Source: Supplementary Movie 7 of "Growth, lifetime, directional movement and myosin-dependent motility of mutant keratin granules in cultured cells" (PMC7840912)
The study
The authors film living MCF-7 cells (human mammary adenocarcinoma line) that stably produce EYFP-K14R125C, a fluorescently tagged keratin 14 carrying a mutation found in the blistering skin disease epidermolysis bullosa simplex. The mutant keratin forms round cytoplasmic granules, and a residual keratin network remains around the nucleus. Single granules are tracked by automated image analysis.

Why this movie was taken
It is a before-and-after drug test in one cell. The cell is in normal medium for about the first 10 min (30 frames planned); the medium is then replaced with medium containing 20 µM para-nitroblebbistatin, a myosin II inhibitor, until 26 min 20 s (50 frames planned). Single panel, confocal, one channel, shown inverted: EYFP-keratin is dark on a light background. Each frame is a projection of 6 focal planes (3.44 µm total height), 20 s apart. Clock (min:s) at top left, with a printed label for the drug; scale bar 10 µm. Only the keratin is labelled; the cell edge and myosin are not.

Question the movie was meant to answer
What do the keratin granules do before and after the inhibitor is added, and does anything about them or the cell differ between the two periods?

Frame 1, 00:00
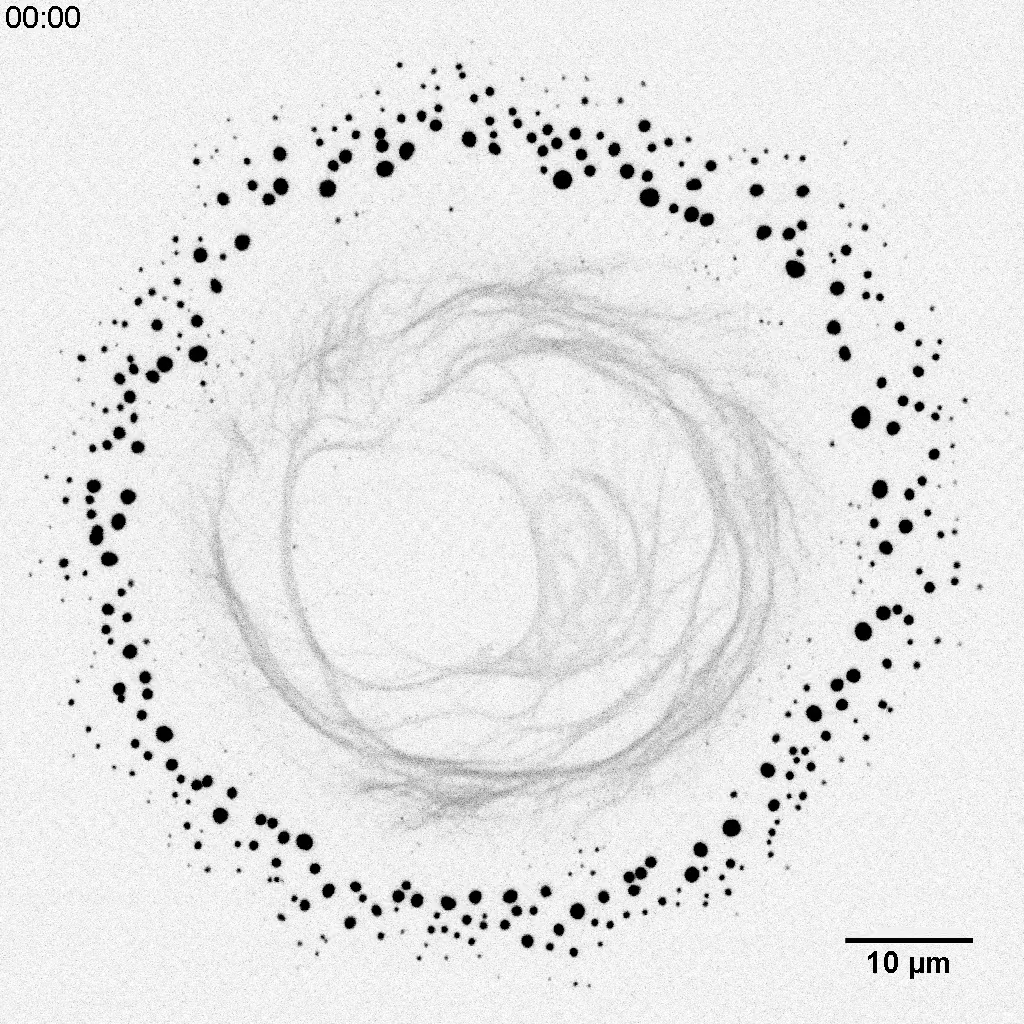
Keratin 14 normally pairs with a type II keratin and assembles into filaments that give epithelial cells mechanical strength. The R125C substitution lies at the start of the rod domain and disturbs this assembly, so much of the mutant protein collects in granules. In other work, such granules arise near the cell edge, move inward, enlarge by growth and fusion, then dissolve into soluble subunits that can feed new granules. Actin flowing inward from the edge probably carries them. Myosin II pulls on that actin, so inhibiting it tests how far granule transport and turnover depend on contractility.

Before the drug, this cell keeps its two keratin populations apart. The granules form a peripheral belt about 70 µm across, with the smallest mostly outermost and the largest, 1 to 1.5 µm, along the inner rim. That gradient fits maturation during inward travel, though one frame cannot show movement. The zone inside the belt holds only sparse, faint specks, so granules probably dissolve there rather than join the network. The residual network, much fainter than the granules, curves in bundles around a keratin-poor region that is probably the nucleus. The belt's near-circular outline suggests a well-spread, unpolarised cell, although its edge is unlabelled.

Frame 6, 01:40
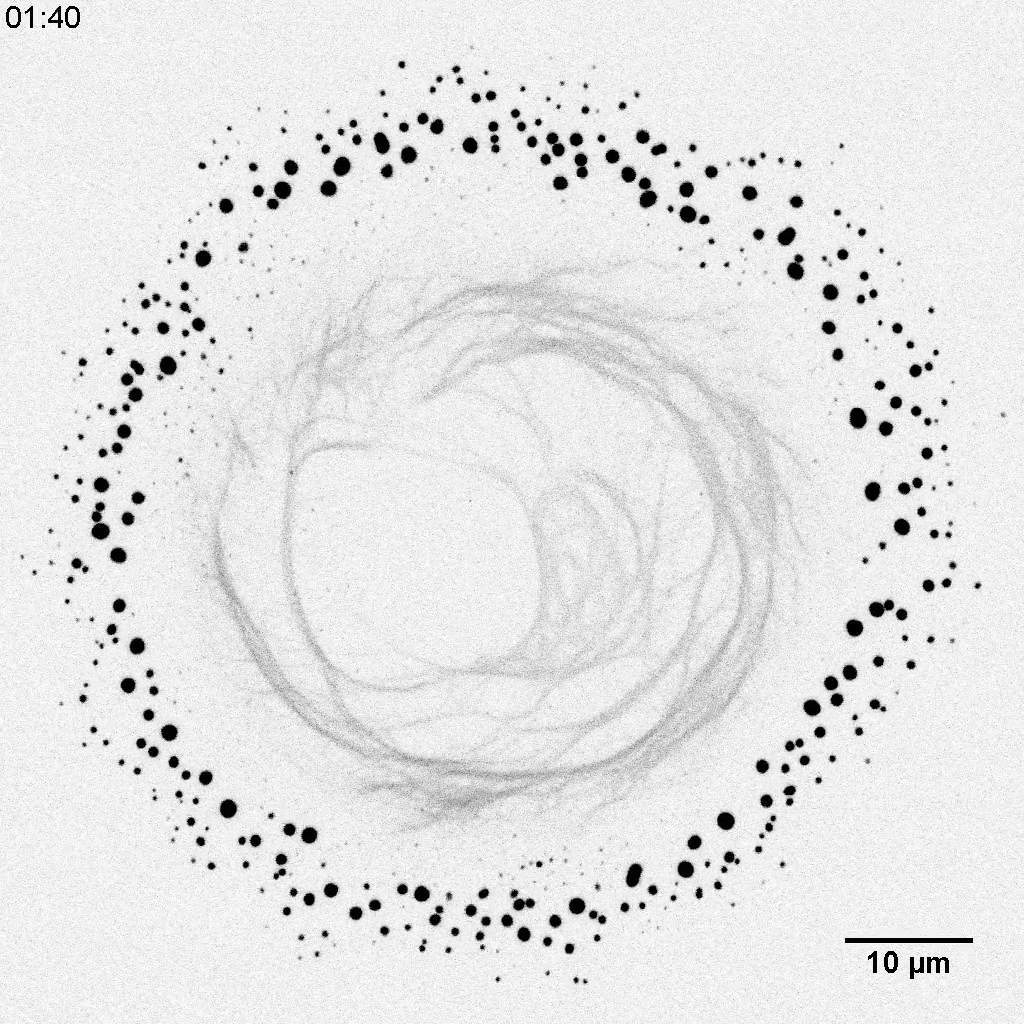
Before the drug, the cell is turning granules over quickly: it carries them inward, fuses them and takes apart those that reach the inner rim. All round the belt, granules drift toward the nucleus by about 0.5 µm on average in 100 s, so the inward travel inferred from the size gradient is now directly visible. Inward actin flow would explain such coherent drift, though actin is unlabelled.

Touching neighbours merge into larger granules, and some pairs are still lobed or elongated, a second route to growth besides subunit addition.

On the nuclear side of the belt, one large granule is already shrinking in the first frames, is pale and ragged by 01:20 and only a trace by 01:40, while the larger granule beside it persists. Others nearby dwindle or vanish. This progressive shrinkage favours dissolution over loss from the imaged volume. Faint specks lie inward of such granules, perhaps remnants or released keratin recondensing. The perinuclear network hardly changes, so the dissolving granules show no sign of joining it.

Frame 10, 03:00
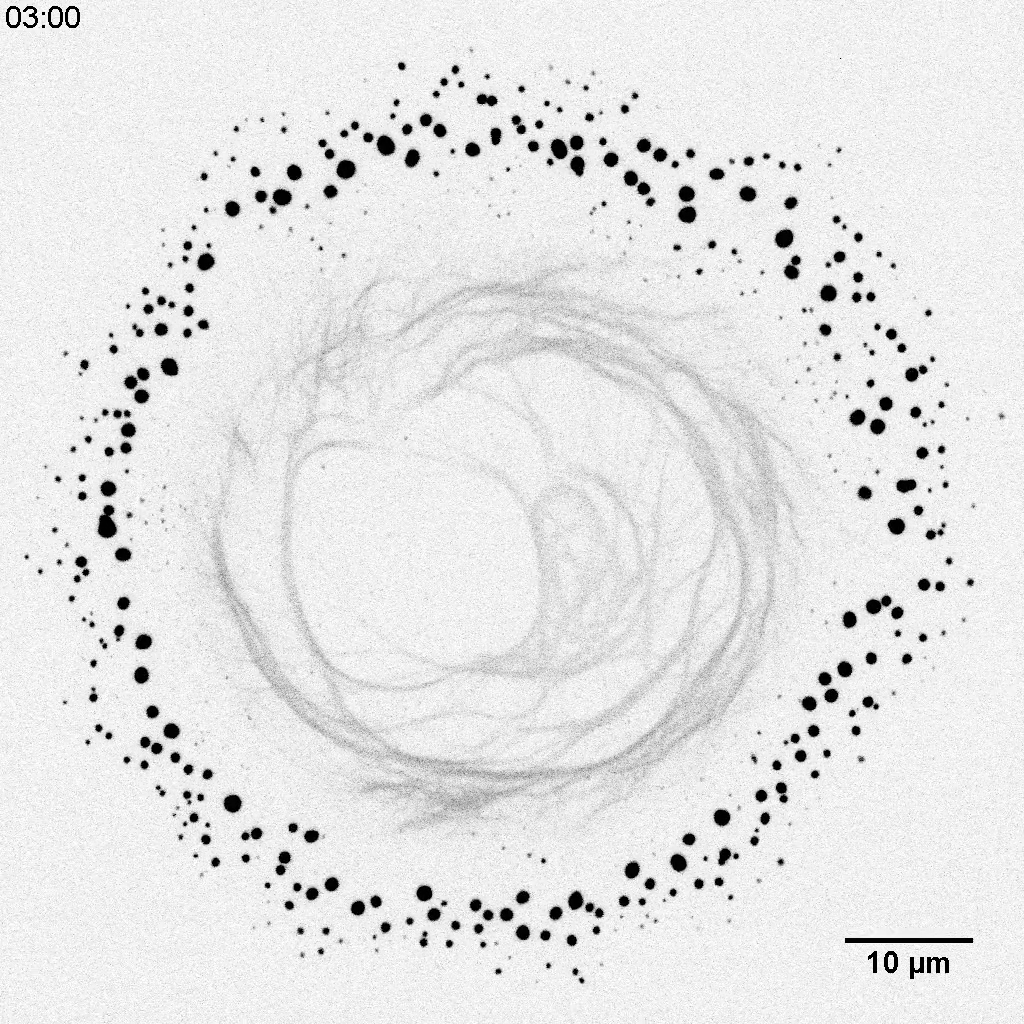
Before the drug, the cell keeps the whole granule cycle running: new granules appear, fuse, drift inward and dissolve within the same 80 s. On one side of the belt, two neighbouring granules at the inner rim have been losing area since the start of the recording, and at first only slowly; the loss then speeds up and both are gone by 03:00. Faint specks become more numerous just inward of granules that are dissolving. That timing and place strengthen the idea that specks come from dissolving keratin, as fragments or as recondensed subunits. Several other large inner-rim granules visibly shrink, so disassembly seems tied to this zone rather than to small size.

Farther out, several tiny granules appear where none were resolved, which fits fresh nucleation, probably from soluble keratin. Touching granules merge, and some lobed pairs round up within 80 s, so their contents can still rearrange. Inward drift continues at about 0.4 µm per 80 s. The perinuclear network barely changes.

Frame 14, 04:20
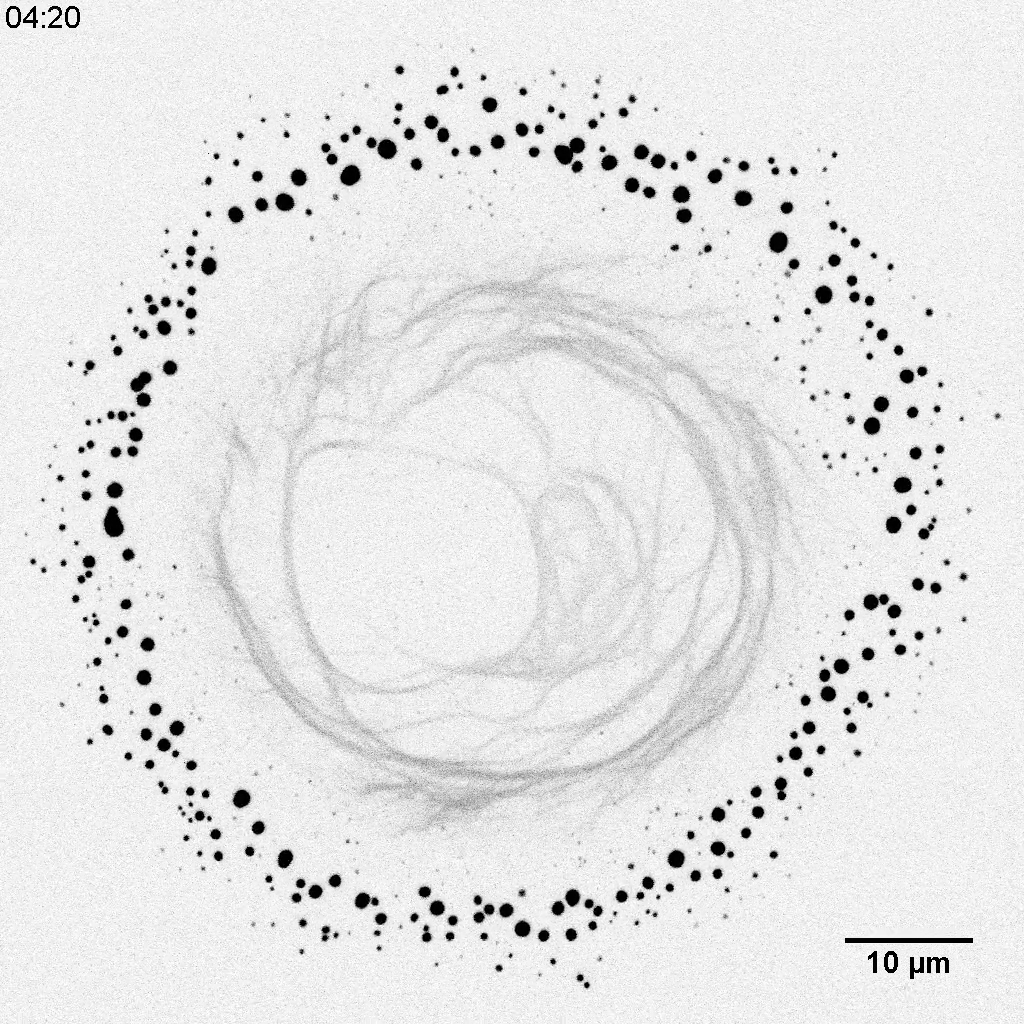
Before the drug, the cell keeps dissolving granules at the inner rim, and the way they come apart is now clearer. On the side where granules dissolved earlier, at least three more large ones turn small, pale and ragged within 40 to 80 s. One breaks down to scarcely more than specks by 04:00. The mottled last stage suggests that a granule loosens internally or fragments, rather than only shedding subunits from a smooth surface.

Position and individual state both seem to matter: the inner member of two close pairs dissolves while its outer neighbour persists, yet the largest granule nearby stays intact. Modification of the keratin, such as phosphorylation, or chaperone activity could set that threshold, but neither is visible here.

Meanwhile, farther out, an elongated pair rounds up and other neighbours fuse, as inward drift continues at about 0.4 µm per 80 s. The perinuclear network barely changes.

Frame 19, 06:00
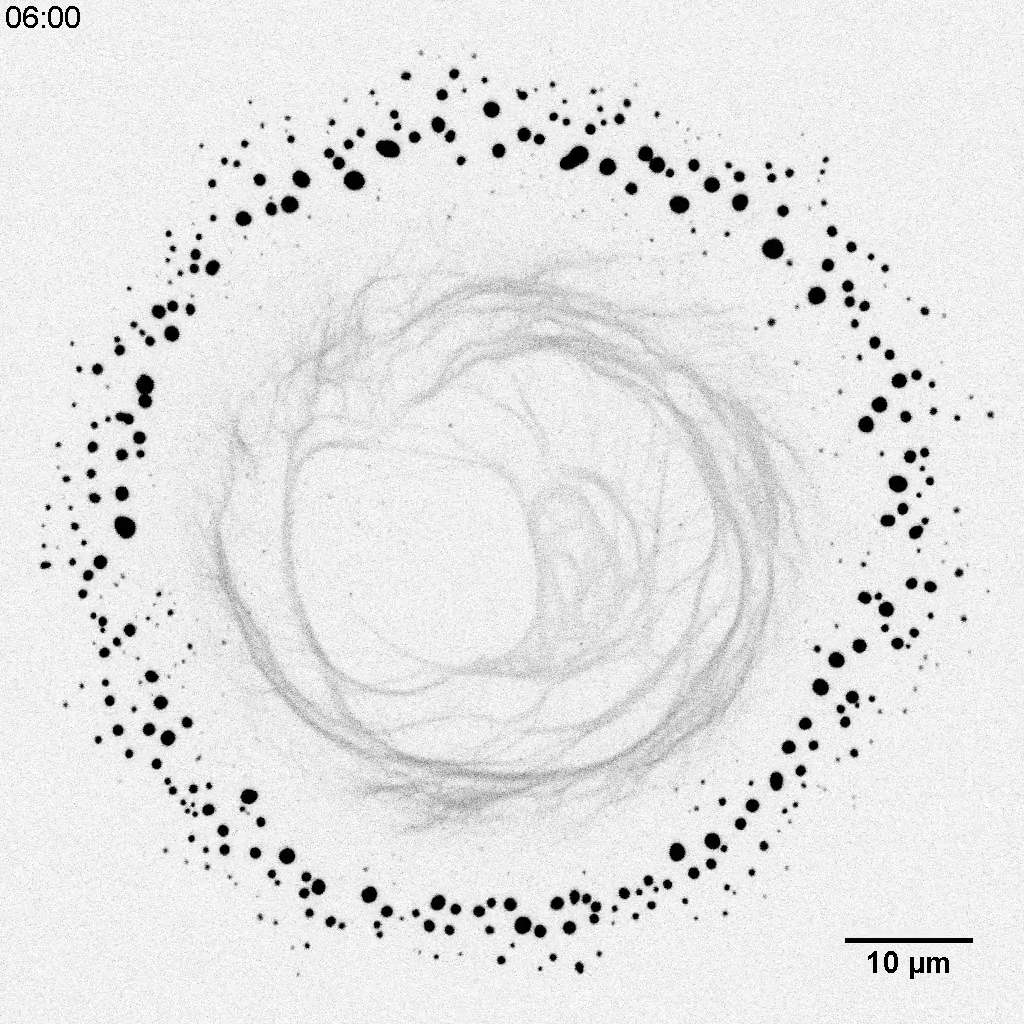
Before the drug, the cell recycles keratin all round the belt: in these 100 s about two dozen granules wider than 0.8 µm dissolve, in every part of the inner rim, and specks form near them. On one side, three medium granules near the inner rim shrink to almost nothing by 05:00, just as many faint specks appear around them. The specks are most numerous near 05:20, and by 06:00 they are fewer but some are darker. They lie up to about 3 µm from the lost granules, so released soluble keratin probably recondenses and then coarsens, rather than the specks being only fragments.

On the earlier side, most of the speck cluster has gone by 06:00 without joining the little-changed network. Specks are therefore short-lived, perhaps returning keratin to the soluble pool. With losses spread round the whole rim, there is no need for a signal that sweeps from region to region; each granule more probably dissolves when it reaches its own limit.

Elsewhere, close pairs fuse and granules drift inward by about 0.5 µm in 100 s.

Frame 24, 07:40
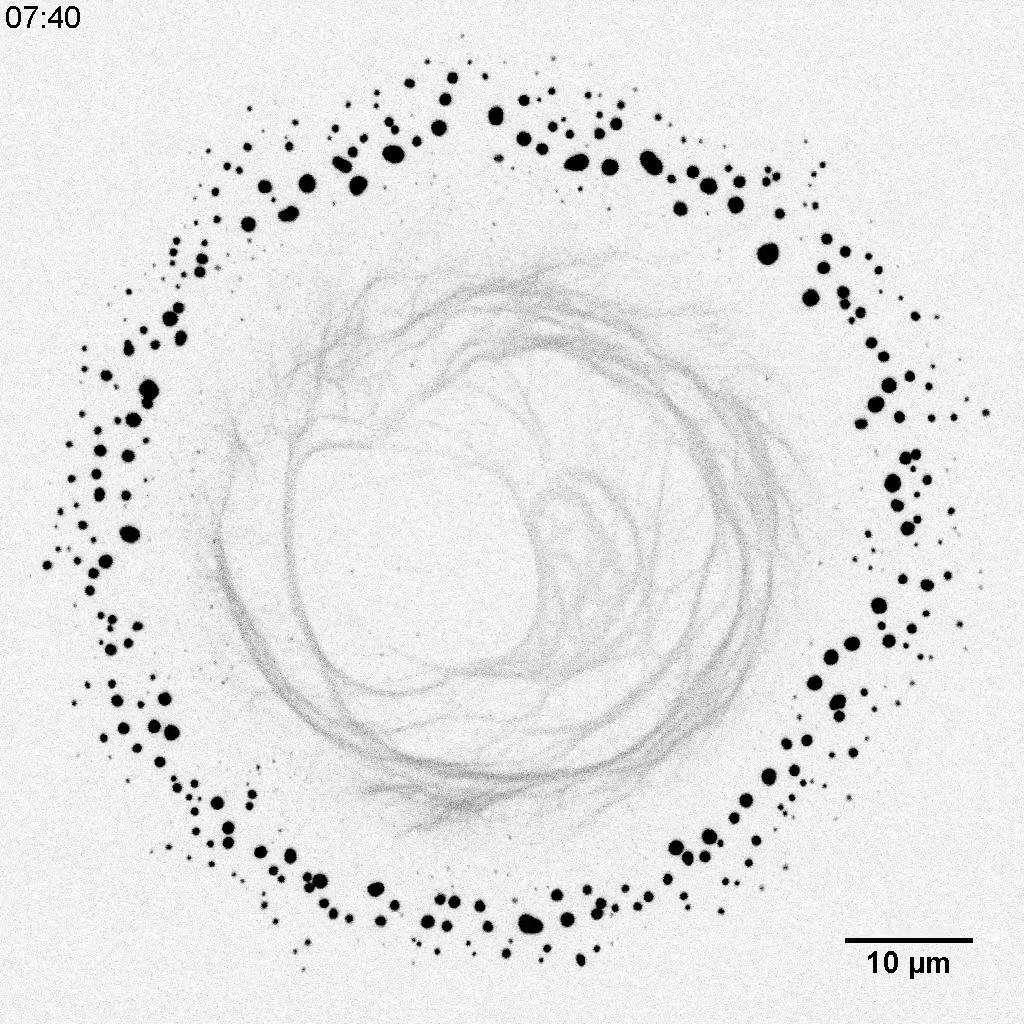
Before the drug, the cell is still dissolving granules at many separate places around the belt at once. This fits each granule crossing its own threshold near the inner rim rather than a signal shared by neighbours.

One medium granule shrinks steadily from about 06:40, is pale and ragged by 07:20 and is gone by 07:40, while the granules just outside it persist. A large, isolated inner granule elsewhere shrinks to small remnants, and another turns pale within about 40 s. On the opposite side, several medium granules disappear and faint specks lie near their former positions, again consistent with released keratin recondensing.

Fusion offsets some of this loss: at least four close pairs join, and several are still lobed or elongated at 07:40, so their contents take tens of seconds to rearrange. Inward drift continues at about 0.5 µm in 100 s, and the perinuclear network hardly changes, so the pre-drug baseline remains active transport with fast turnover.

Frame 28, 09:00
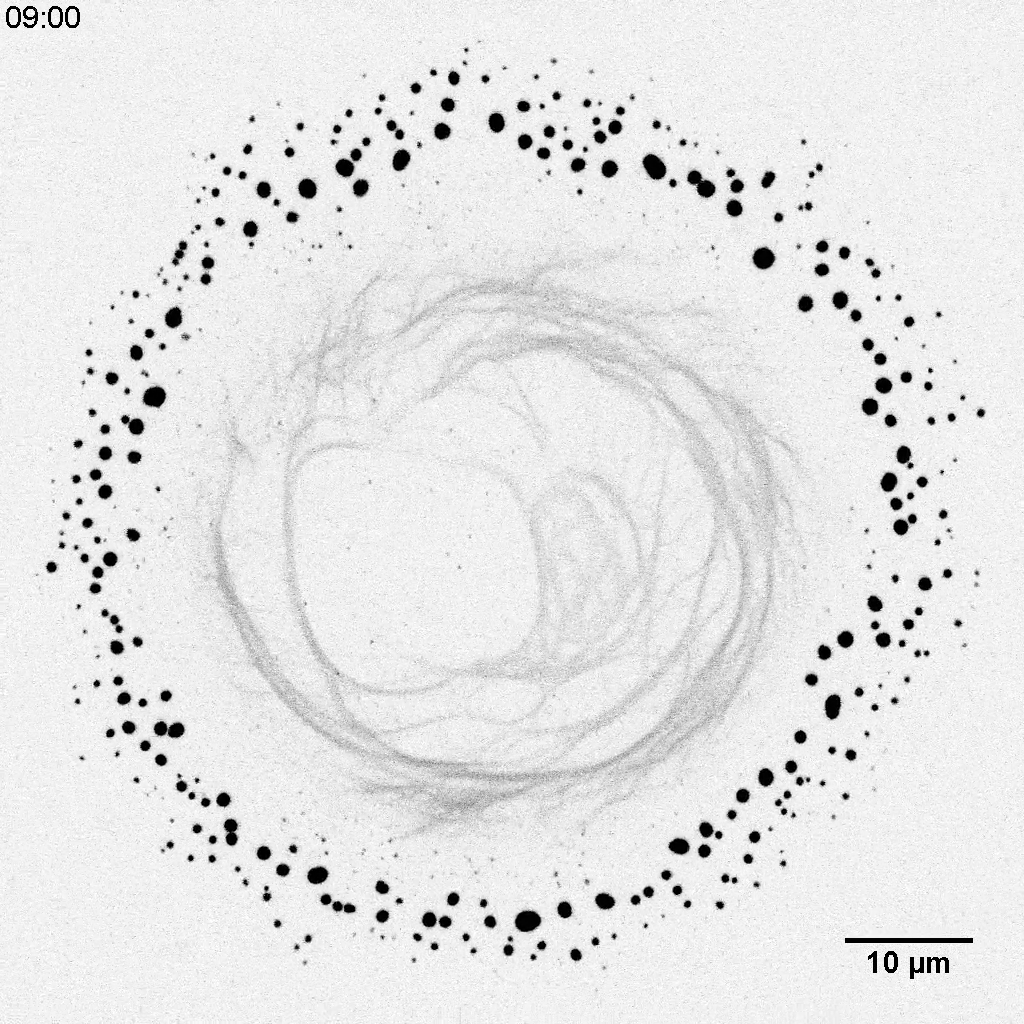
Before the drug, the cell still takes granules apart all round the belt, and fusion clearly does not protect them. At the inner rim, two granules join by 07:40 and the product is round by 08:00, yet it is already losing area; it has shrunk to a small remnant by 09:00, with a cluster of new faint specks just inward. A merged granule can therefore dissolve with no pause after fusing, so dissolution probably depends on the place or chemical state of its keratin rather than on the time since it fused.

Nearby, another inner-rim granule shrinks by 08:20, turns ragged by 08:40 and is a pale trace by 09:00, while the two granules just outside it fuse and persist. A larger one shrinks to a fraction of its size. Several other close pairs fuse, and tiny granules appear at the outer margin, so formation continues as well.

Inward drift is steady at about 0.37 µm in 80 s, or nearly 0.3 µm/min, as it has been since the start, and the perinuclear network barely changes. This is the rate to compare with myosin II inhibition.

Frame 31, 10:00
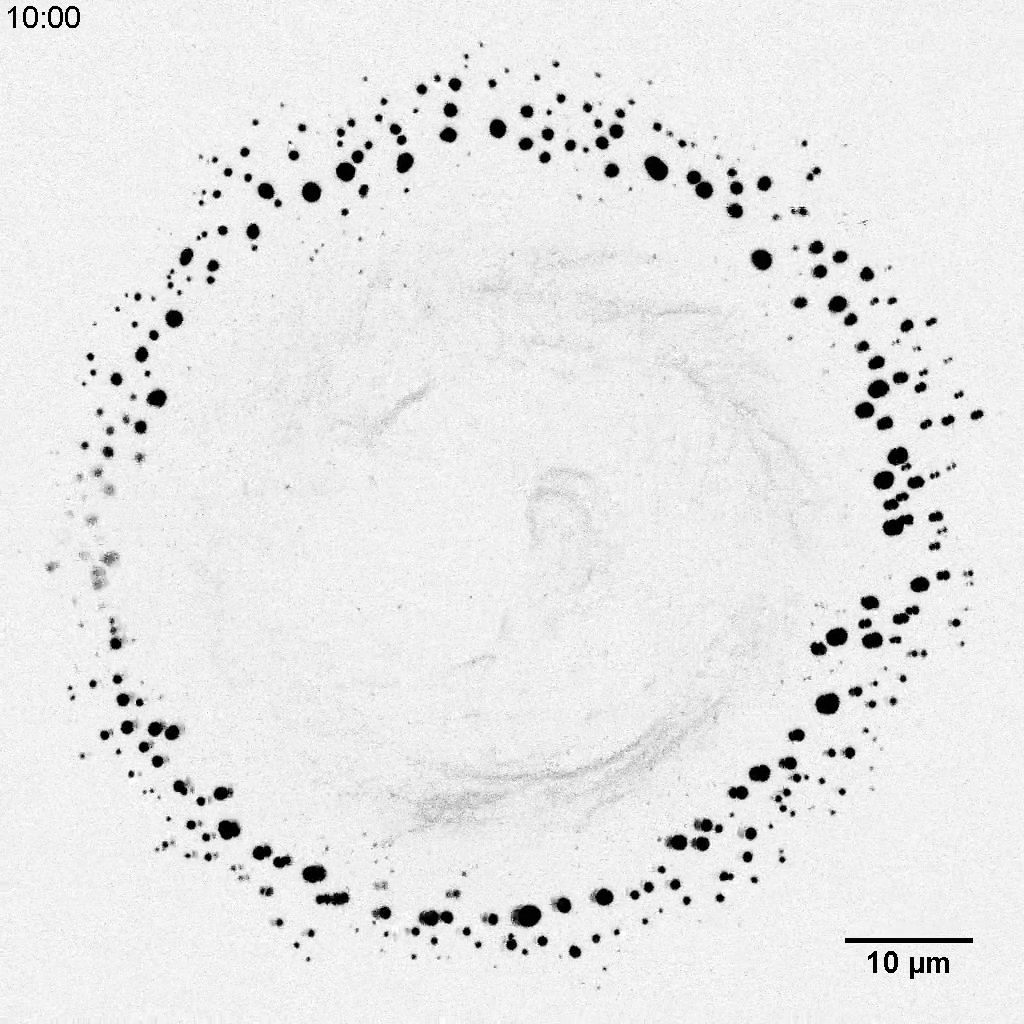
The cell keeps its granule cycle running to the end of the baseline, and nothing yet points to a myosin II effect. At the inner rim, one medium granule shrinks by 09:40 and only faint traces remain near its place at 10:00. Another disappears within the minute while its outer neighbours persist. Close pairs also merge at several places around the belt, so fusion and dissolution still run side by side.

The abrupt change between 09:40 and 10:00 is probably not biological. Many granules appear doubled by about 1 µm in one shared direction, those on the opposite side pale and blur, and the network, steady until then, almost disappears. Simultaneous granule division and network disassembly within 20 s is implausible; the cell or focus probably shifted between planes, perhaps as the medium was exchanged. No drug label appears yet, so network recovery in focus is the test of this reading.

